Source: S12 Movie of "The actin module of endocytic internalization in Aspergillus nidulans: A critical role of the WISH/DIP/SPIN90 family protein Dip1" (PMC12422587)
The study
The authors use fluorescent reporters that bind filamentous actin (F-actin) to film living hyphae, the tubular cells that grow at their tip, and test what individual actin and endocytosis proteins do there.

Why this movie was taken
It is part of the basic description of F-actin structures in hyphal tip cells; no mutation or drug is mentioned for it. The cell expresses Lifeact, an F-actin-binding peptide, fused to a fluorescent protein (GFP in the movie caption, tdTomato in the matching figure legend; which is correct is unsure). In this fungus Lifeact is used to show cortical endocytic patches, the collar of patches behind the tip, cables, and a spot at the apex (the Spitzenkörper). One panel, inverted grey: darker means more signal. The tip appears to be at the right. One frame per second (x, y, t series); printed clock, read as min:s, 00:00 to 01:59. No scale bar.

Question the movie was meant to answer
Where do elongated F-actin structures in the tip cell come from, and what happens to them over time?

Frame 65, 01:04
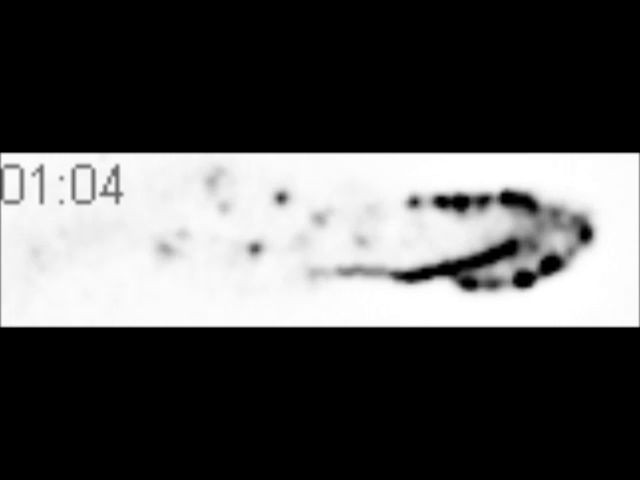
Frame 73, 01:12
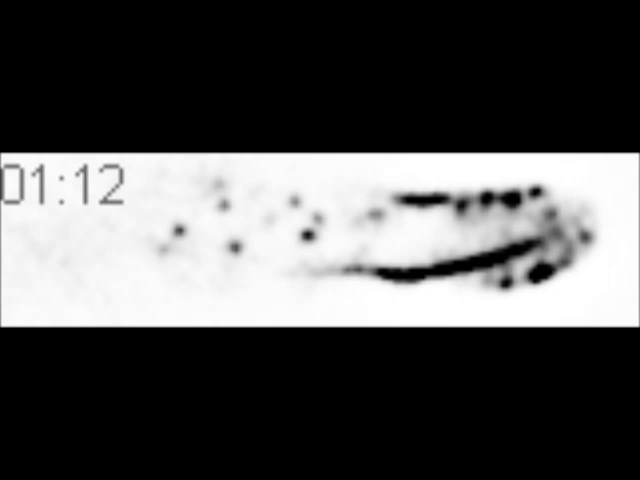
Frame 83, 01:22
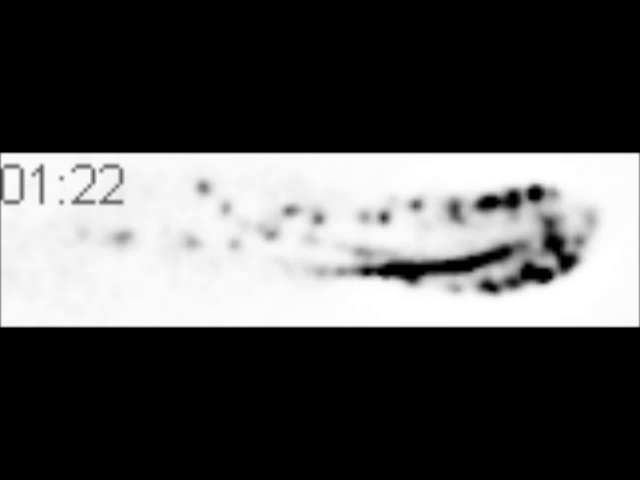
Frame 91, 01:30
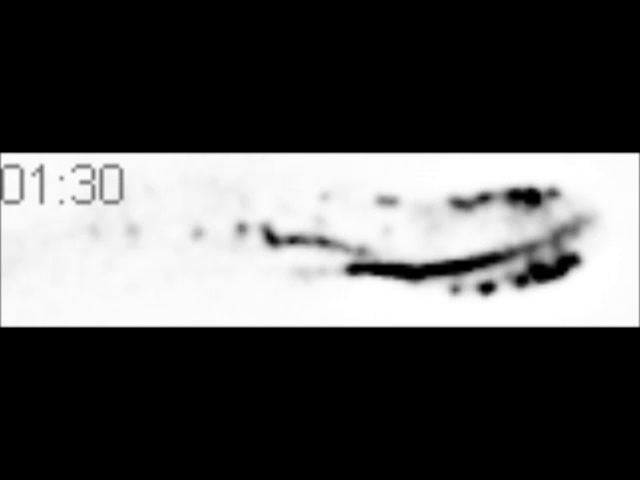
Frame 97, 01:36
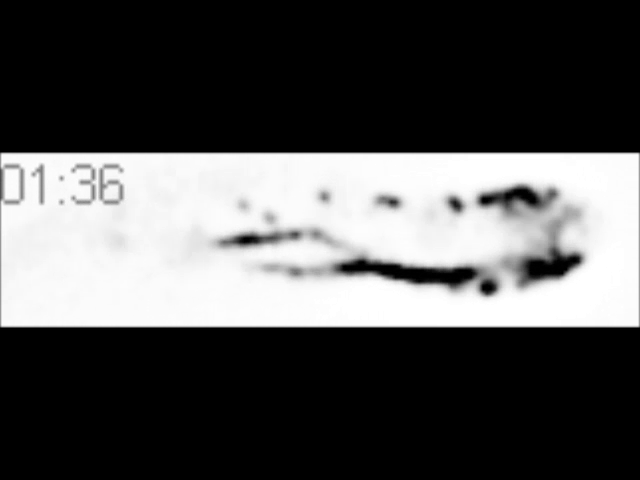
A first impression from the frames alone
Dense F-actin fills in along a thin tail that is already there and stops near the tail's end. Seen: a faint tail leads the dense part of the long cable throughout. The tail lies well behind the dense end by 00:57, creeps farther back by 01:20-01:41, and the dense part reaches the same places roughly 10-20 s later by eye. At about 01:51 the dense part becomes blunt close to where the faint tail had ended and goes little farther. Inference: elongation may have two steps, a thin leading filament and then thickening by added filaments or crosslinker zippering. The notes report rear filling but not this delay or the shared endpoint.

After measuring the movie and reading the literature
A thin actin strand later becomes thick
In one cable of one fungal tip cell, a faint, thin actin strand stayed in place for about 40 seconds before it brightened to match the thick cable beside it, but the thick part then grew past where the strand had been resting.

What cannot be tested comes first. This cell has no z-stack, no unsaturated recording, no bleached mark and no crosslinker channel, so the mechanism stays open. The count is one cable of two measured, in one cell, with no clean repeat elsewhere.

The long actin cable in this Aspergillus tip cell has a faint, thin extension pointing away from the tip. Does the thick cable fill in along it and stop where it ends?

The extension is real. It first joins the cable to a patch that drifts away from the tip in frames 33-48. It then holds a dim level for about 40 s (frames 50-92; slopes within 0.2 grey levels per s at x 300-345), while the thick front creeps at about 1.2 px/s. Later the thick front covers the stretch at about 7.5 px/s. Its lead shrinks from 60-90 px to about 12-25 px, so thick part and tail do not move together at a fixed distance.

Two details of the original note fail. Seven of 12 usable positions show delays of 34-53 s, some of them lower bounds, and only two lie within 10-20 s. The shared stopping point fails too: the tail rested at x 285-300, lengthened to about x 230-240 just ahead of the thick front, and the thick end stopped at x 233-242. In this last stage the two are one soft edge.

What fills the strand? An island at x 295-300 strengthens without moving while x 330, nearer the tip, is dimmer. That favours F-actin added in place. Against it, the tipward end retreats at the same time and dense area stays at 1795-2567 px, as sliding along the strand would give; my attempt to measure sliding failed. A tilt into focus is less likely, since the tail is as narrow as patches (12.3 versus 11-13 px), but it is not excluded.

In the srv2Δ movie S19 a worm moves over a faint line, but an earlier worm had used that track and nearby patches reach similar brightness. Four other movies were seen only as contact sheets.

The paper shows this cell in Fig 5, where the faint end is visible, and says the cable grows away from the tip and is released. I found no thin-first stage in the passages read. Widening of existing actin bundles by added filaments is reported for other structures, in abstracts. What remains is the timing and order in one cable.

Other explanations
1. Dense bundle sliding along a thin pre-existing strand (25%). For: both ends shift, dense area is roughly constant, the paper describes moving worms, and in S19 a worm follows a faint line. Against: island brightening ahead of a dimmer gap; the mostly fixed bend does not count against it, since sliding along a curved track keeps the bend.
2. Tail in a slightly different focal plane, tilting into focus (12%). For: x,y,t series with no z-stack, and the island could be a segment rising into the plane. Against: tail width equals that of patches, dim for 40 s, brightening ordered in space. Not excluded; clipping or deconvolution could narrow a dim line.
3. A second thin cable or worm merging in projection (8%). For: the second worm lay beside this cable from frame 82. Against: it separates upward and moves away.
4. A soft leading edge exaggerated by saturation. It explains the last stage: at x 260 the 25-to-100 lag is 9 s, and on the unsaturated upper worm it is 2-8 s at 9 of 13 positions. The other 4 worm positions give 15-24 s (likely early patch crossings), which weakens this reference. It does not explain the 40 s plateau.
Crosslinker zippering: untested.

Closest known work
Nearest opened: PMC12422587 (source), same cell, basipetal growth and release of this cable; what is left as new is only the timing and order, thin strand first and dense later, in one cable. PMC4860496 (A. nidulans cables, opened by keyword): tropomyosin-labelled cables elongate and shrink at about 0.6 µm/s, and high Lifeact reduces actin dynamics; no thin-then-dense sequence in the passages returned. PMC8233038 (yeast cables; opened, but the keyword search for taper/thinner/thickness gave no match, so only the abstract was used): cable extension slows toward the cell rear. Abstract or opening only, not opened: PMC5061545 (Drosophila sarcomere arrays grow radially by recruiting peripheral filaments), PMC11643313 (stereocilia widen by adding filaments to an existing core), PMC9479110 (polymerisation and crosslinking occur together) - same general kind, different structures.

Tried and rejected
Thickness cross-correlation to detect sliding inside the dense cable: the script stopped with an error and the shifts obtained were inconsistent (-25 to +5 px over 4 s), so sliding was not measured. Apex position returned the image edge, so tip drift was not measured. Defocus by lateral width: no broadening seen. No scale bar, so distances are in displayed pixels. Four early threshold crossings were set aside as probable patches. Front positions per threshold in a check jump where the tail is uneven, so the kymograph and per-position timings were preferred. S19 as a repeat: rejected as clean, because an earlier worm had used the track.

